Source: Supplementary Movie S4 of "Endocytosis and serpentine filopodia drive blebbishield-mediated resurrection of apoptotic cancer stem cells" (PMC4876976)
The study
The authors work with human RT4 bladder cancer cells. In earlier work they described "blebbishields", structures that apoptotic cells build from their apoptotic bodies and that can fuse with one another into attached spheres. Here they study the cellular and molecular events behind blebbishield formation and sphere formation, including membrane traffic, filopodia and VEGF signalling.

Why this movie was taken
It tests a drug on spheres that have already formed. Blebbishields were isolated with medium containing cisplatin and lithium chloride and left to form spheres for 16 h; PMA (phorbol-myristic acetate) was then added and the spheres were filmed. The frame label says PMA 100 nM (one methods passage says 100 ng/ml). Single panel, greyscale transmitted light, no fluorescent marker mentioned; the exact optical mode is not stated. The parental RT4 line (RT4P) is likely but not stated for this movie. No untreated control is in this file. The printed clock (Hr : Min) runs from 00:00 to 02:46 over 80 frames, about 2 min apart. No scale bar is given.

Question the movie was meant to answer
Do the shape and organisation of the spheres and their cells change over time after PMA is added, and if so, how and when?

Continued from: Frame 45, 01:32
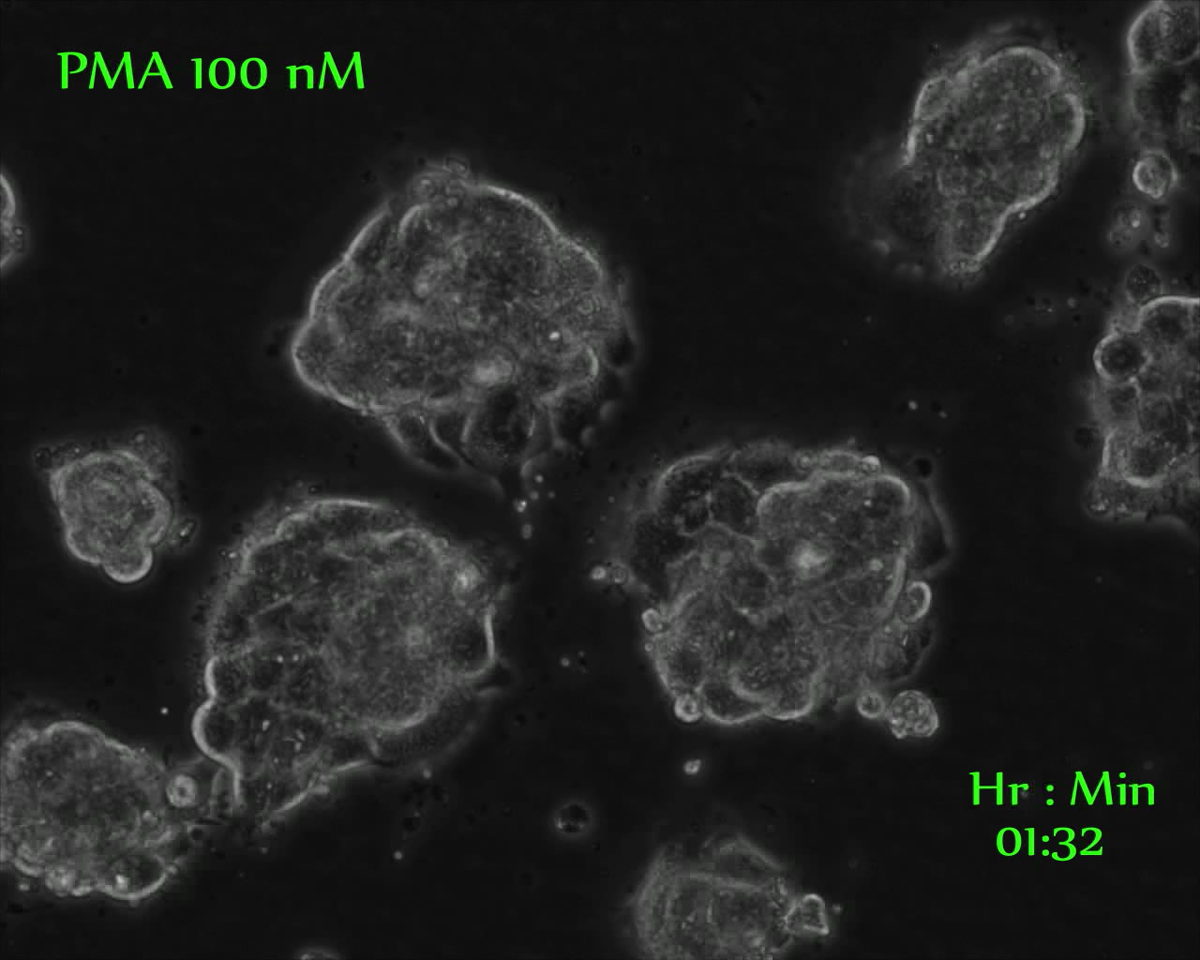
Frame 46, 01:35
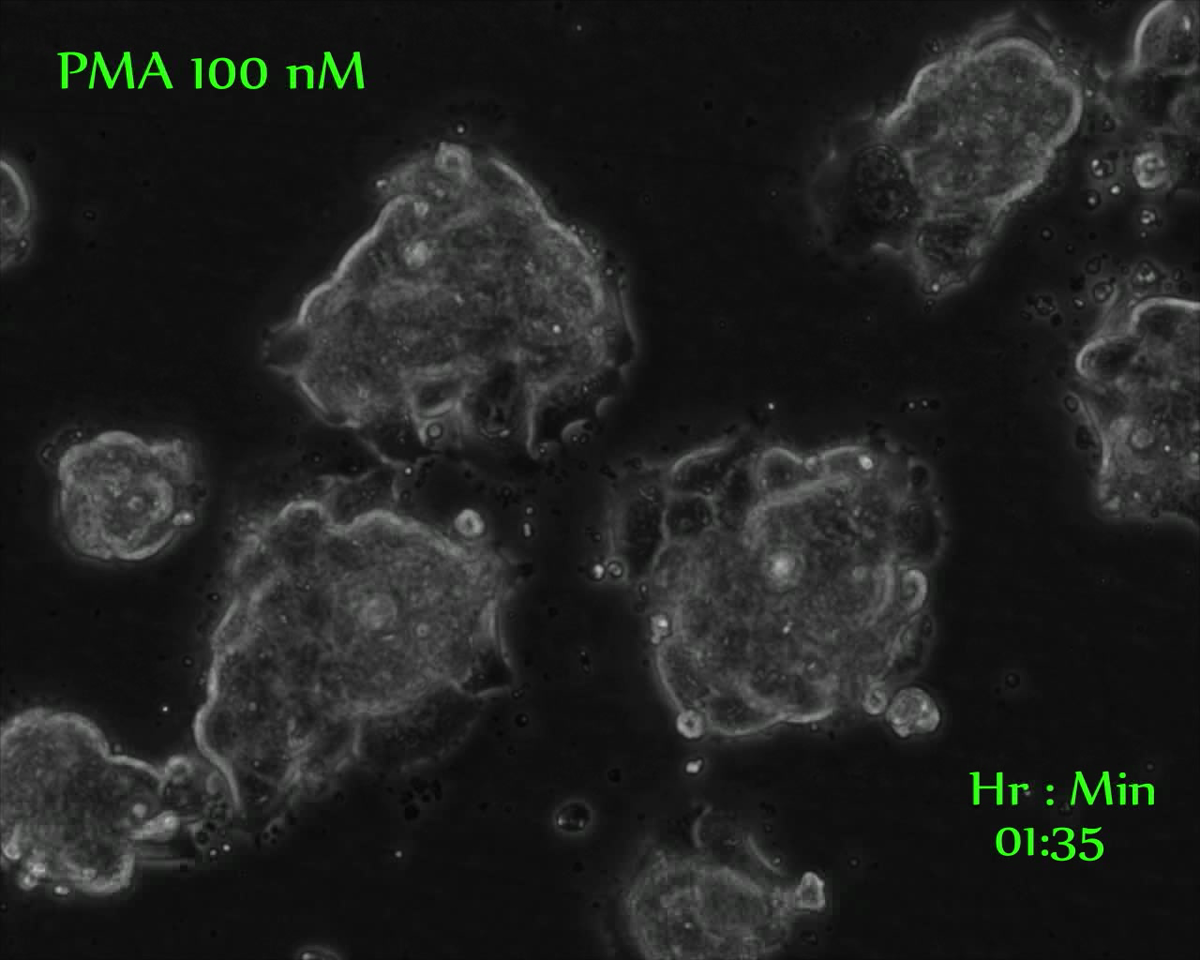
Flattened, joined cells now come into clear view around and between the spheres. Beside the upper-right sphere, the blurred apron and its darker disc resolve in nearly the same place into a thin cell around a granular oval, probably a nucleus, or two, as expected of a flattened whole cell. Thin cell margins reach from the lower rim of the upper central sphere and the top of the lower central sphere and nearly bridge the gap, though true contact is unproven. The upper sphere shows a flat, pointed cell at its left corner, and the crescent below the lower central sphere proves to be a flat cell.

Most of this spreading probably preceded the step and is only now in focus: specks fixed to the dish become darker and sharper in place, as they would if the focal plane dropped toward the dish. The lower focus can also account for part of the changed sphere outlines and for the small bodies that appear, although an unrecorded break is not excluded, so I would not read a spreading rate from this step. PKC-driven actin protrusion and new adhesions would fit the flat cells. The thick cores persist, so dispersal remains incomplete.

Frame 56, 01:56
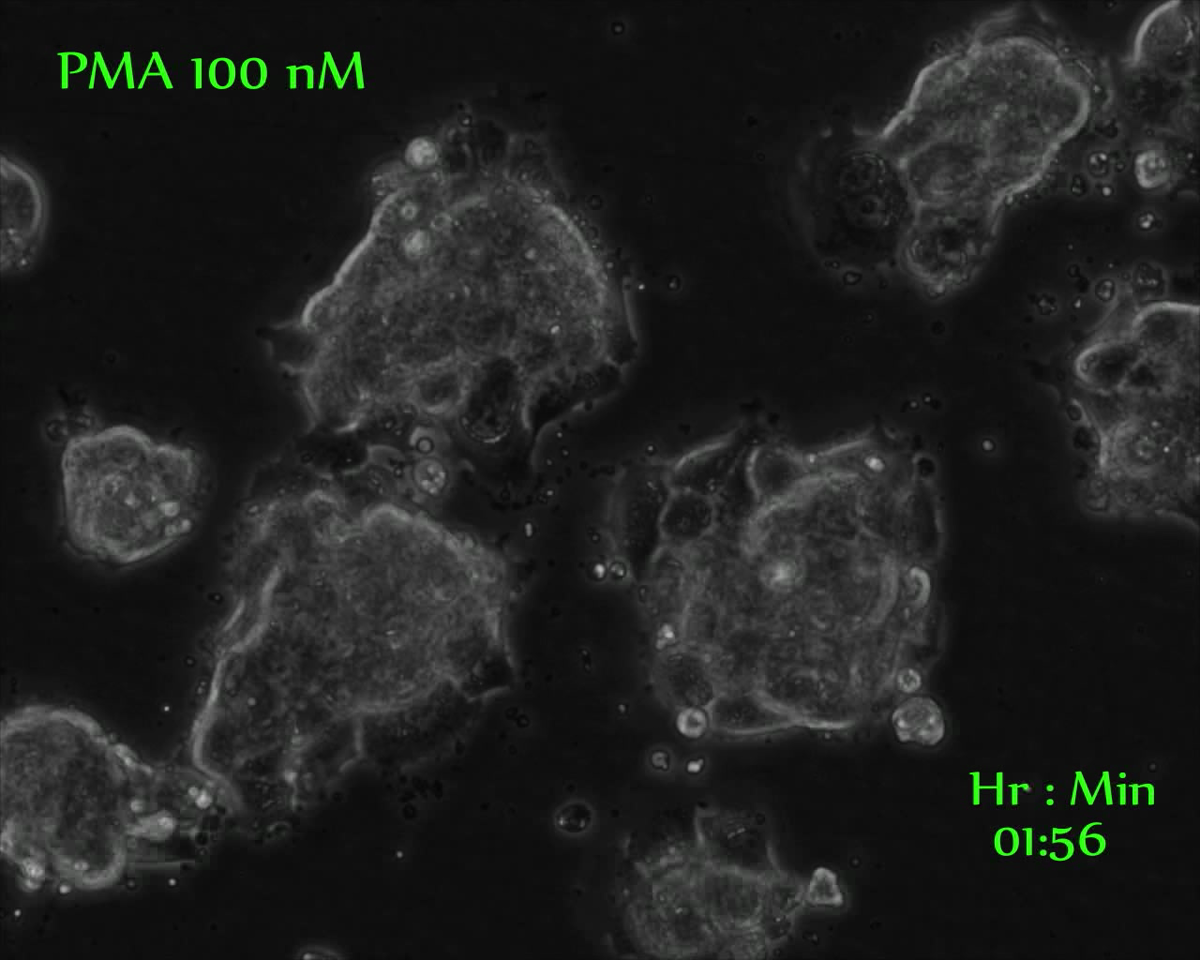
Spreading continues as a gradual, joined-cell process, and it now draws on the thick part of the upper central sphere. From about 01:45 its top rim gives way to a low-contrast apron of flattened cells, while the bright edge of the core settles further in, as if cells were moving from the mound into a sheet. PKC-driven protrusion, with traction on retained junctions, would explain this.

Between the two central spheres, thin cell margins now overlap or abut across much of the gap, though true junctions cannot be seen. A small round body leaves the lower sphere's rim, enters the gap by about 01:45 and stays there, perhaps caught or pulled by spreading cells; drift followed by sticking is also possible.

A flattened cell becomes clear at the right central sphere's lower-left edge, the bottom sphere extends an angular sheet, and the smallest sphere turns polygonal, suggesting tension between anchored corners. The slower pace supports treating the abrupt 01:35 change with caution. Cores persist.

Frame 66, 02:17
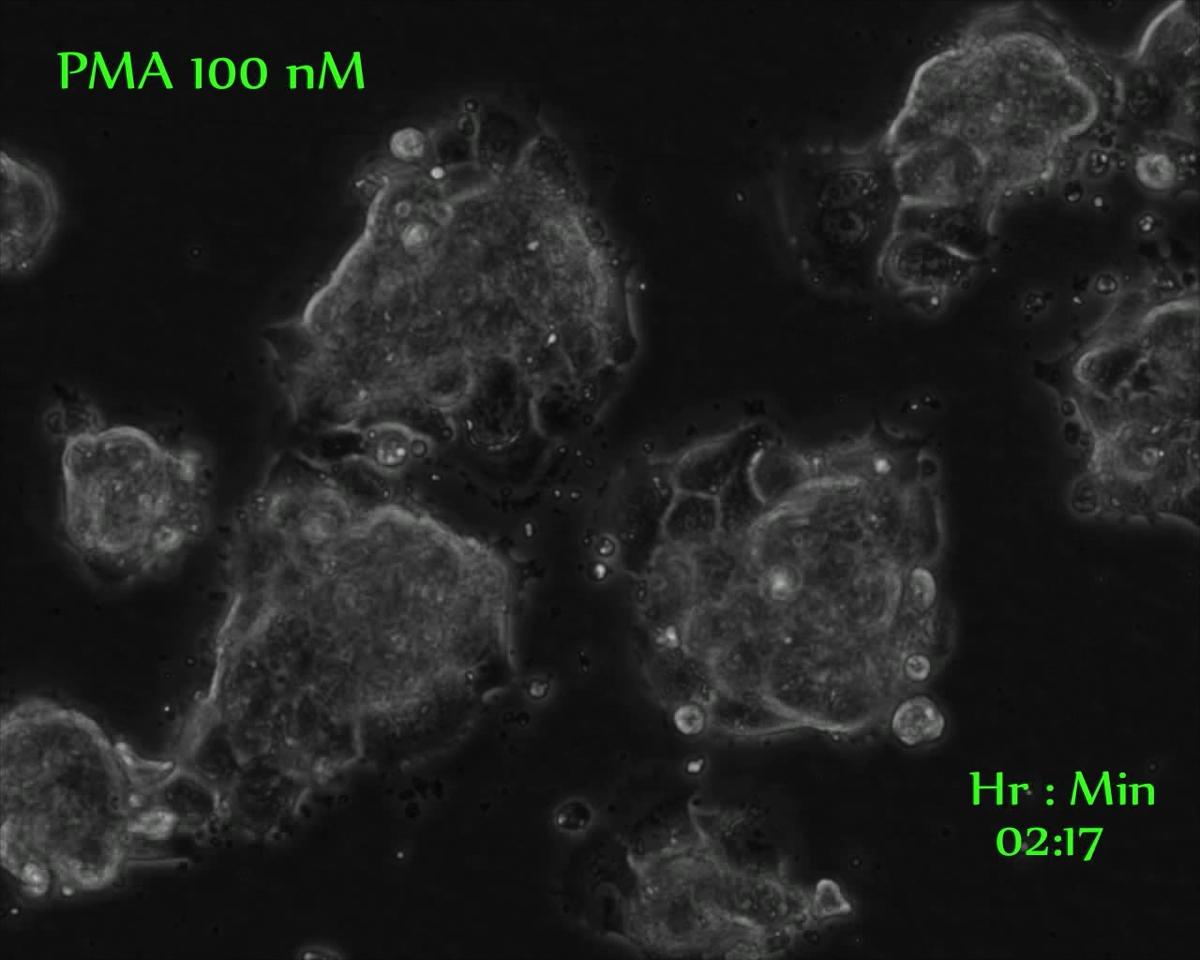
The spheres are still passing cells from thick mounds into joined, flattened sheets. In the lower central sphere, the long left margin shortens and dims, and from about 02:06 the lower-left part becomes a low, granular area with faint cell outlines. The remaining core is more compact, as expected if edge cells pull outward while still joined to it. Its lower-left tip now meets flattened cells from the neighbouring sphere, so a second bridge may be forming, though junctions cannot be seen.

In the upper central sphere, the core's upper-right rim fades as the apron widens, and the right central sphere's flat cells meet at clearer polygonal borders, arguing for retained adhesion. PKC-driven protrusion, with continued adhesion, remains a plausible cause.

The round body in the gap shifts toward the upper sphere and by 02:06 lies inside a lens-shaped outline, so it may itself be a spreading cell, or rest on one, rather than merely trapped debris. By 02:17 a thin, low-contrast rim shows beneath the smallest sphere's lower margin, so it too may be starting to flatten.

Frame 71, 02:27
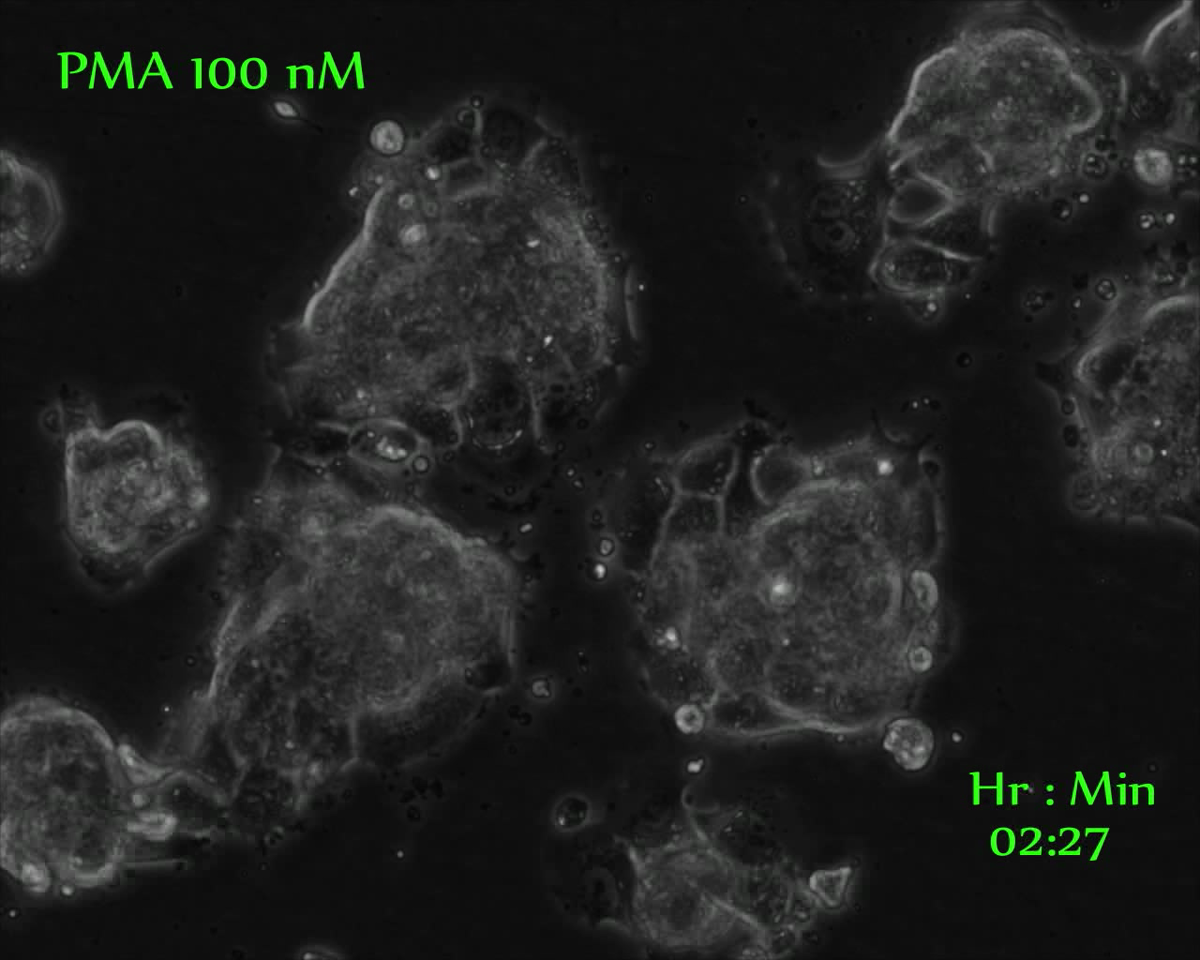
The spheres continue to spread as joined cells, and more of their edge cells now appear as separate, bounded units. In the gap between the two central spheres, the round body loses its circular outline and sits as granular contents inside a longer, tapered lens, which favours a flattening cell over trapped debris. Below the upper-right sphere's core, a smooth oval rimmed by a bright border appears at about 02:25 among granular cells. Its lack of granules suggests a space opening between cells or a large vacuole rather than a new cell. The neighbouring flat cell develops a curved upper edge, while its outer margin stays thin. PKC-driven actin protrusion with retained junctions still fits.

The bottom sphere changes differently: a rounded mound becomes distinct beside its flat sheet, so local contraction may accompany spreading. The smallest sphere's lower rim widens into a dark, thin sheet bounded by a straight margin, so it is now spreading as well.

At the right central sphere's lower corner, the cluster that docked earlier turns and shifts along the rim, so it is only loosely attached. A spindle-shaped body appears beyond the upper sphere at 02:21 and stays; with no visible exit from that sphere, it probably drifted in and stuck. The cores persist.

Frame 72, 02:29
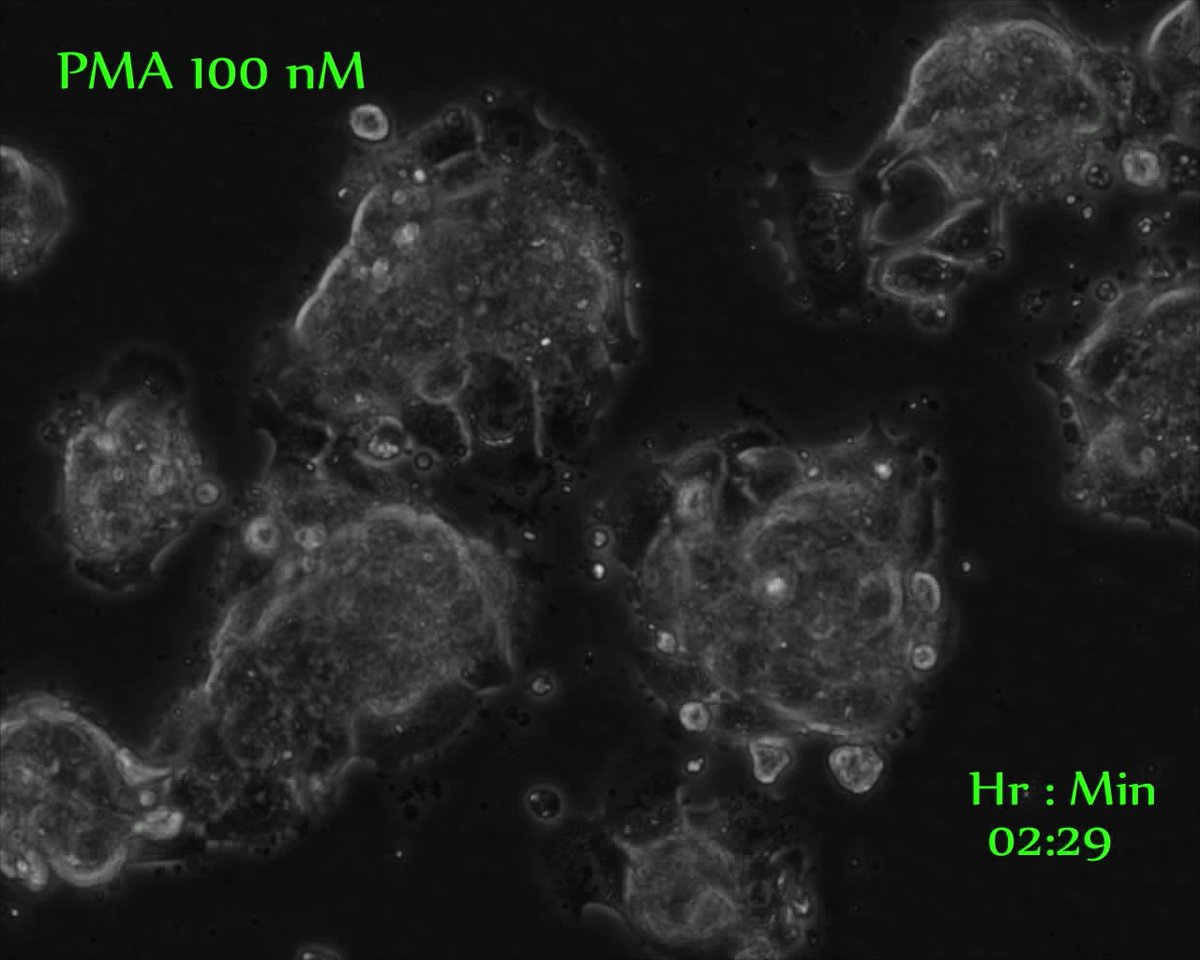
The spheres continue to flatten, but nearly all of them change at once. Specks on the dish stay in place and equally sharp, so this is probably an unrecorded gap or a disturbance, and the step should not be read as a two-minute rate. The smallest sphere loses its bright upper rim and its thin sheet stands out more clearly. Below the upper-right core, the smooth oval enlarges into a broad, granule-free space with bright curved margins, while the cells beneath it become angular and still abut. Local opening between cells would fit PKC-driven traction or junction loss, although a large vacuole is not excluded.

In the right central sphere's upper-left sheet, a rounded granular body now covers part of the polygonal borders; it could be a cell rounding up or debris settled on top. The bottom sphere loses its diagonal seam and its core looks rounder.

The triangular body beside the bottom sphere is gone and a similar one lies under the right central sphere, where the docked cluster has also shifted along the rim, so both probably moved with the medium. The spindle-shaped body also disappears, so it was not firmly stuck as I suggested. In the gap, the lens gives way to a round body, weakening my flattening-cell reading.

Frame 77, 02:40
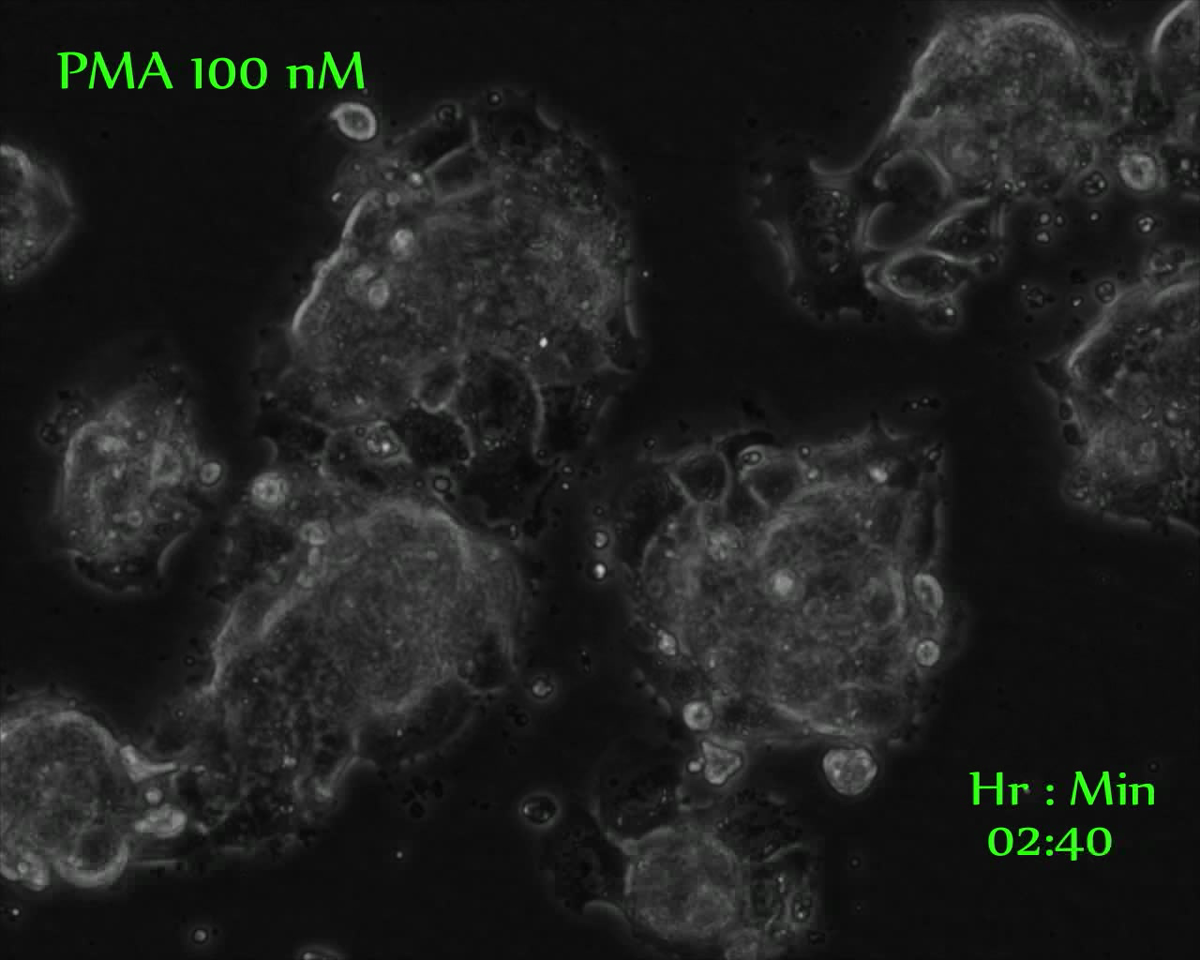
The spheres keep flattening as joined cells, now in small steps, which supports treating the 02:29 jump as an unrecorded gap. Below the upper central sphere, a ridge between spread cells bows into an arc around a thin, dark cell, and the apron beyond it reaches further toward the lower sphere. The bottom sphere's core becomes rounder while dark, thin sheets widen around its upper and left sides. PKC-driven protrusion at the edge, with cortical tension rounding the core, could produce both.

Below the upper-right core, the smooth space persists between C-shaped bright margins, so it was not a passing rearrangement. In the gap, the round body again sits as granular contents within a bounded, angular outline, reviving the flattening-cell reading, though a body resting on a cell remains possible. In the right central sphere, the granular body moves progressively toward the core and the cell borders it had covered are visible again, so it probably lay on top of them. It could be carried by inward cortical flow. The thick cores persist.

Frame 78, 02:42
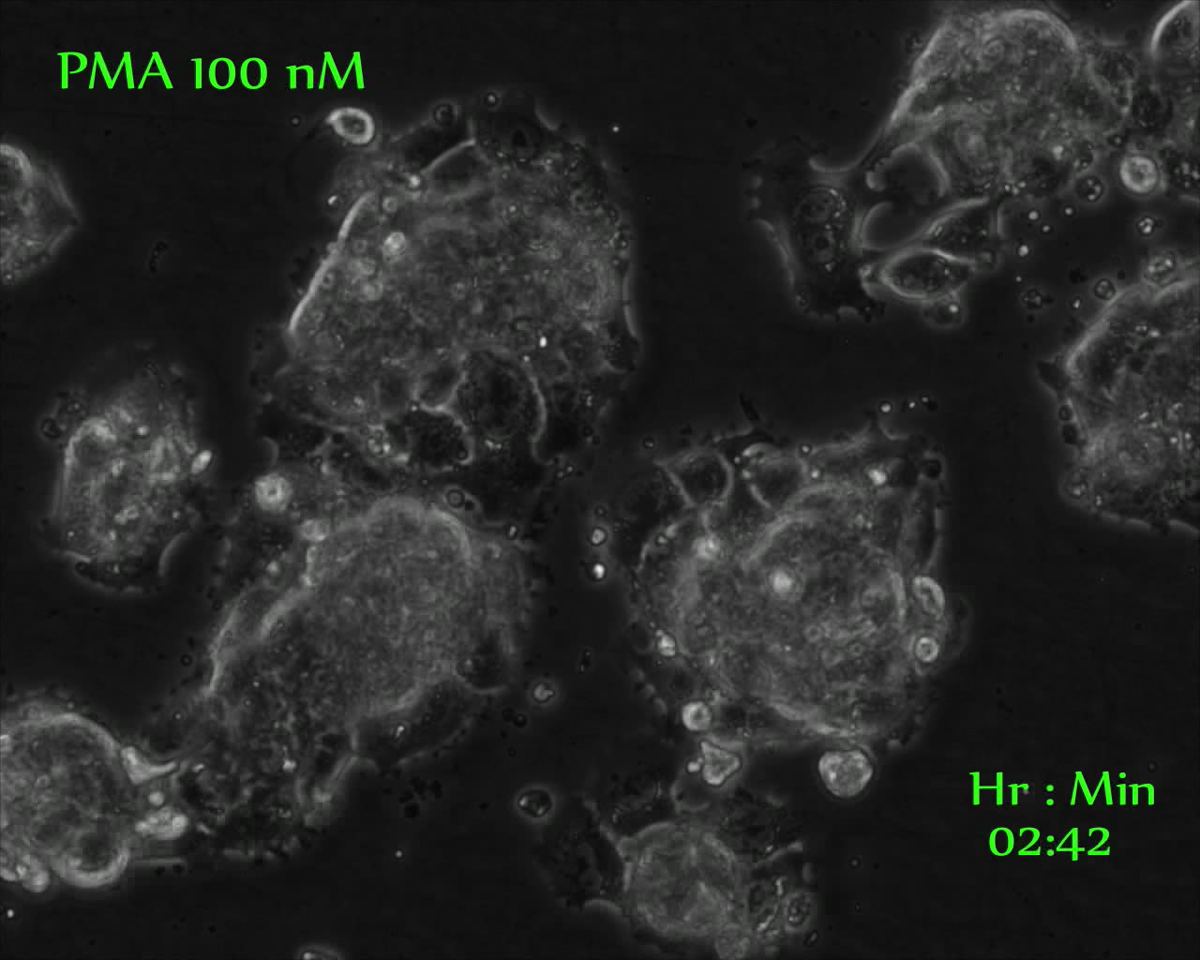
The spheres are still flattened as joined cells, with cores intact, and the sudden change across the field at this step owes more to a brighter image than to biology. Background and cells brighten together, and apart from this the shapes change only a little more than between ordinary frames, so a short gap or disturbance is possible but no rate should be read. The outermost flat cell beside the upper-right core keeps its thin margin and the granular oval, probably a nucleus, that it has shown since 01:35, and the smooth space next to it persists. In the low sheet between the lower central sphere and its lower-left neighbour, granules and dark, thin patches look clearer, partly because contrast has risen, and the two spheres remain bridged, although junctions remain unseen.

In the gap between the central spheres, the angular outline around the granular body breaks up while the dark cell beside it persists, so its identity stays unresolved. In the right central sphere, the granular body sits slightly farther from the core, which weakens my suggestion of steady inward cortical flow. No cell clearly leaves a sphere.

